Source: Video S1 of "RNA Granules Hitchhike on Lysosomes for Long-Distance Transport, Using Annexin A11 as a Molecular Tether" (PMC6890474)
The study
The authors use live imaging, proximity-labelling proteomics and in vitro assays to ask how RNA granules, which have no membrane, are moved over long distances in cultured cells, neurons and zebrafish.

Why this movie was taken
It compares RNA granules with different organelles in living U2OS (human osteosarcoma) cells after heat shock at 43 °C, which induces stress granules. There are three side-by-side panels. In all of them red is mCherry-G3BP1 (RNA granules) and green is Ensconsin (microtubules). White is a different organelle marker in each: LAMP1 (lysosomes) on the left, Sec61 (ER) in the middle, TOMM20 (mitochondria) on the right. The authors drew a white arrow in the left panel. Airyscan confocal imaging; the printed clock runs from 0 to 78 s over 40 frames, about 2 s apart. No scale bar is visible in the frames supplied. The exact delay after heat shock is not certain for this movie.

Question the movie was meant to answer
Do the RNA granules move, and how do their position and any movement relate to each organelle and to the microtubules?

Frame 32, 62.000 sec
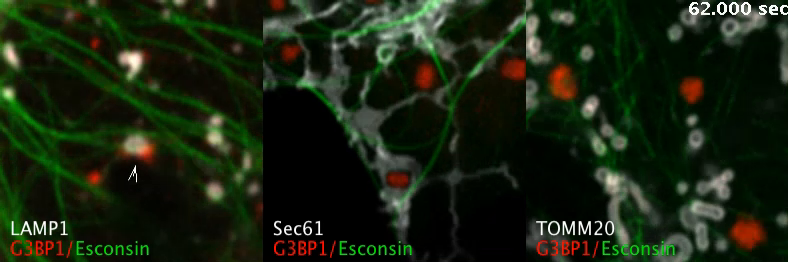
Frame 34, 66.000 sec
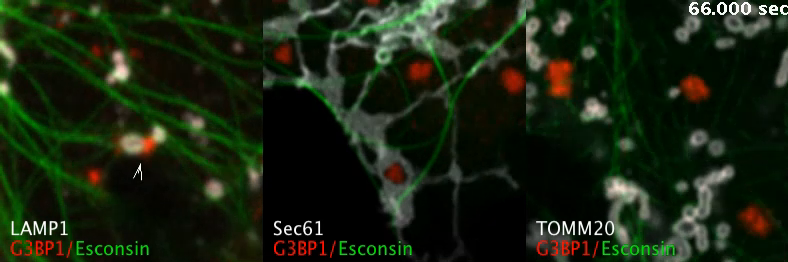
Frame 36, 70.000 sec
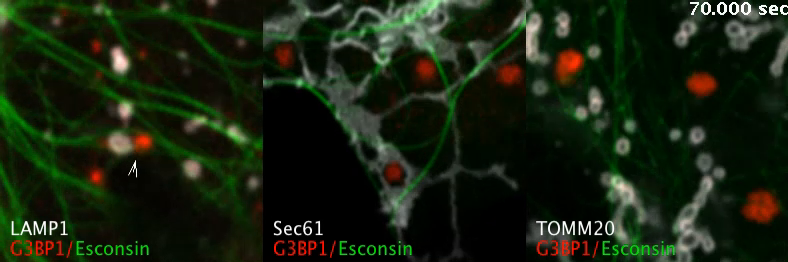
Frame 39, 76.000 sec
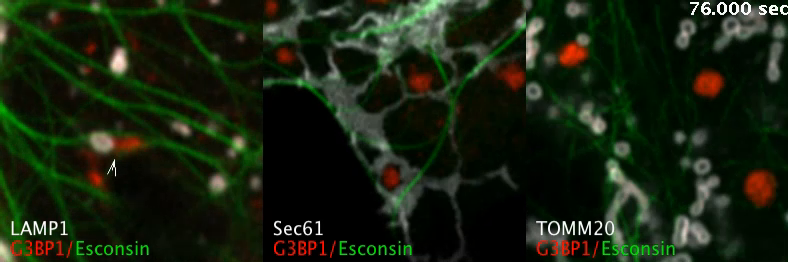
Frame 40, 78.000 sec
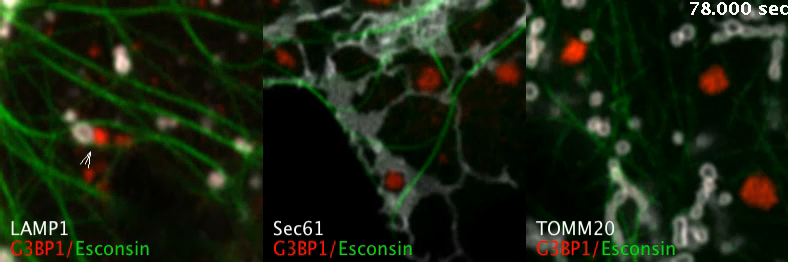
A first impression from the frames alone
Lysosome pulling may stretch, neck and pinch the RNA granule, with fast recoil of the attached part. Seen: a narrow dim gap opens at 70 s, a tapered neck follows at 72 s, and a long, dimmer streak lies along the microtubule at 76 s. At 78 s a compact, brighter G3BP1 body sits on the lysosome and a dimmer piece trails behind a gap. The attached part brightens and rounds up within one 2 s interval, as expected if a liquid-like thread broke and surface tension pulled the ends back. Inference: organelle motors could set granule size by shearing, and the recoil time would report condensate viscosity and surface tension in a living cell. Two granules travelling together, a bridge out of focus, or motion during the scan could look the same.

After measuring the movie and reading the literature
RNA granule leaves a tail behind moving lysosome
In one granule, once, as its lysosome runs along a microtubule the RNA granule becomes a streak for one frame, and two seconds later a compact granule sits on the lysosome with a dim red piece about 0.9 micrometres behind; a true pinch-off cannot be told from a second small granule or material moving in from outside the focal plane.

Whether the granule really split could not be tested: there is no z-stack, no frame after 78 s and no motor inhibition, and the tests that could be run lean against simple pinching. What follows is one event in one granule.

Stress granules have no membrane, so one towed by a lysosome might deform or tear. The marked granule is compact at frame 36 (12.2 x 10.8 px) and 20.5 x 9.0 px at frame 39, its longest state. At frame 40 a bright body touches the lysosome and a dim one lies 22 px behind, about 0.9 um using the scale inferred from Fig S1F. The trough is 51 against background of 10-14, so a bridge is possible. The lysosome runs during both intervals.

Four measurements go against pinch and recoil. First, of 10 clean lysosome steps above 10 px, only the two in this event accompany aspect above 2; the step into frame 36 left the granule compact, and the step-elongation correlation loses significance without frames 39-40. Second, at frame 39 most red is at the far end; at frame 40 most is on the lysosome. The median shifts 26 px, at least as far as the lysosome. A neck snapping beside the lysosome would have left the bulk behind. Third, the attached body alone carries 39.0k units, near the earlier whole (40.5-43.9k), and the tail adds 15.3k: material entered the optical section or focus changed. Fourth, early elongation at 37-38 happens with the lysosome nearly still.

Comparison granules are mixed. The same granule was contorted at frames 8-12 and had a faint appendage at 24-26 without staying divided. The one neighbouring granule, with no visible lysosome, lengthens and appears in pieces at 39-40. A granule in the mitochondria-labelled cell forms a dumbbell and compacts. In favour of something special, none of five fully tracked granules elsewhere reached aspect 2.28. Scan artefacts look unlikely: the lysosome stays single and rounded.

No repeat was found in three movies opened, of which only mmc5 partly tests it. Fig S1F prints the two-body end state without comment; Fig 1C shows another irregular granule with a satellite. The nearest opened paper reports stress-granule fission at necks crossed by ER tubules, untestable here because ER is unlabelled. What would be new is coupling to a lysosome run, which is not shown.

Seen: a shape change and a trailing red body. Untested: cause, separation, and any material property. Fast 3D imaging with lysosome, ER and G3BP1 labels would decide.

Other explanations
1. Lysosome pulling draws out and pinches one liquid granule, with recoil: about 0.2. For: streak along the track then two maxima during a run. Against: 8 of 10 clean large steps gave no strong elongation; bulk was distal at 39 and proximal at 40, whereas a neck snapping beside the lysosome would leave the bulk behind; total rises 32%; early elongation with the lysosome nearly still; neighbour breaks up too. Only the variant in which the bulk is reeled in and a tail is shed remains live. 2. Two separate granules or a satellite coming into view: about 0.25. For: the attached piece alone (39.0k) is close to the whole earlier intensity (40.5-43.9k); faint red satellites lie around this lysosome at frames 24-26 and 32-38. Against: the streak at 39 is continuous to the tail position. 3. Scan motion, averaging, channel lag or splicing: about 0.05. Lysosome stays rounded (aspect 1.18-1.31 at 34-39; 2.3 at 40 is a merged neighbour) and is not doubled; lobes are unequal; no abnormal frame difference. Sequential channels could still alter lysosome-granule spacing. Saturation is small (at most about 20 px). 4. ER-tubule fission: cannot be tested, ER is unlabelled in this panel.

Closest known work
Nearest opened: PMC10088059. U-2 OS stress granules and P-bodies divide at constricted necks, with ER tubules across 100% of scored events. Same: G3BP granule fission at a neck beside an organelle. Differs: ER, arsenite washout with ISRIB, no lysosome pulling. Left as new, if real: division coupled to a lysosome run, which is not shown here. PMC11928461 (opened): ANXA11-lysosome mechanics; speculates that stiffening resists shear in co-transport; no granule splitting in passages read. PMC6890474 (source, opened). PMC10191439 (abstract only): stress granules have irregular base shapes and bending elasticity, so ordinary shape change is expected and surface-tension-only recoil is unsafe. PMC9106579 (abstract only): microtubules are denser near stress granules. PMC5373408, recalled as TDP-43 granule viscosity in axons, was not available: untested.

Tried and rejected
Mass conservation: cannot decide, and its direction is against a closed split (+32%; in-plane total ranges 31k-62k over the movie). Elongation versus lysosome step: weak and carried by the last two frames. Splice/scan artefact: no support. Recoil time, viscosity, surface tension: rejected, one 2 s interval and unknown depth. Control granules in ER and TOMM20 panels: 5 of 6 tracked fully, M2 lost. Frame 40's aspect of 2.59 is two bodies joined by the threshold. Correction to my first draft: the frame 24 step follows a merged lysosome mask and is no longer used; and 'longest body in the movie' was too wide, since the neighbour's joined mask at frame 39 is longer. mmc7-9 not opened (axons and zebrafish).

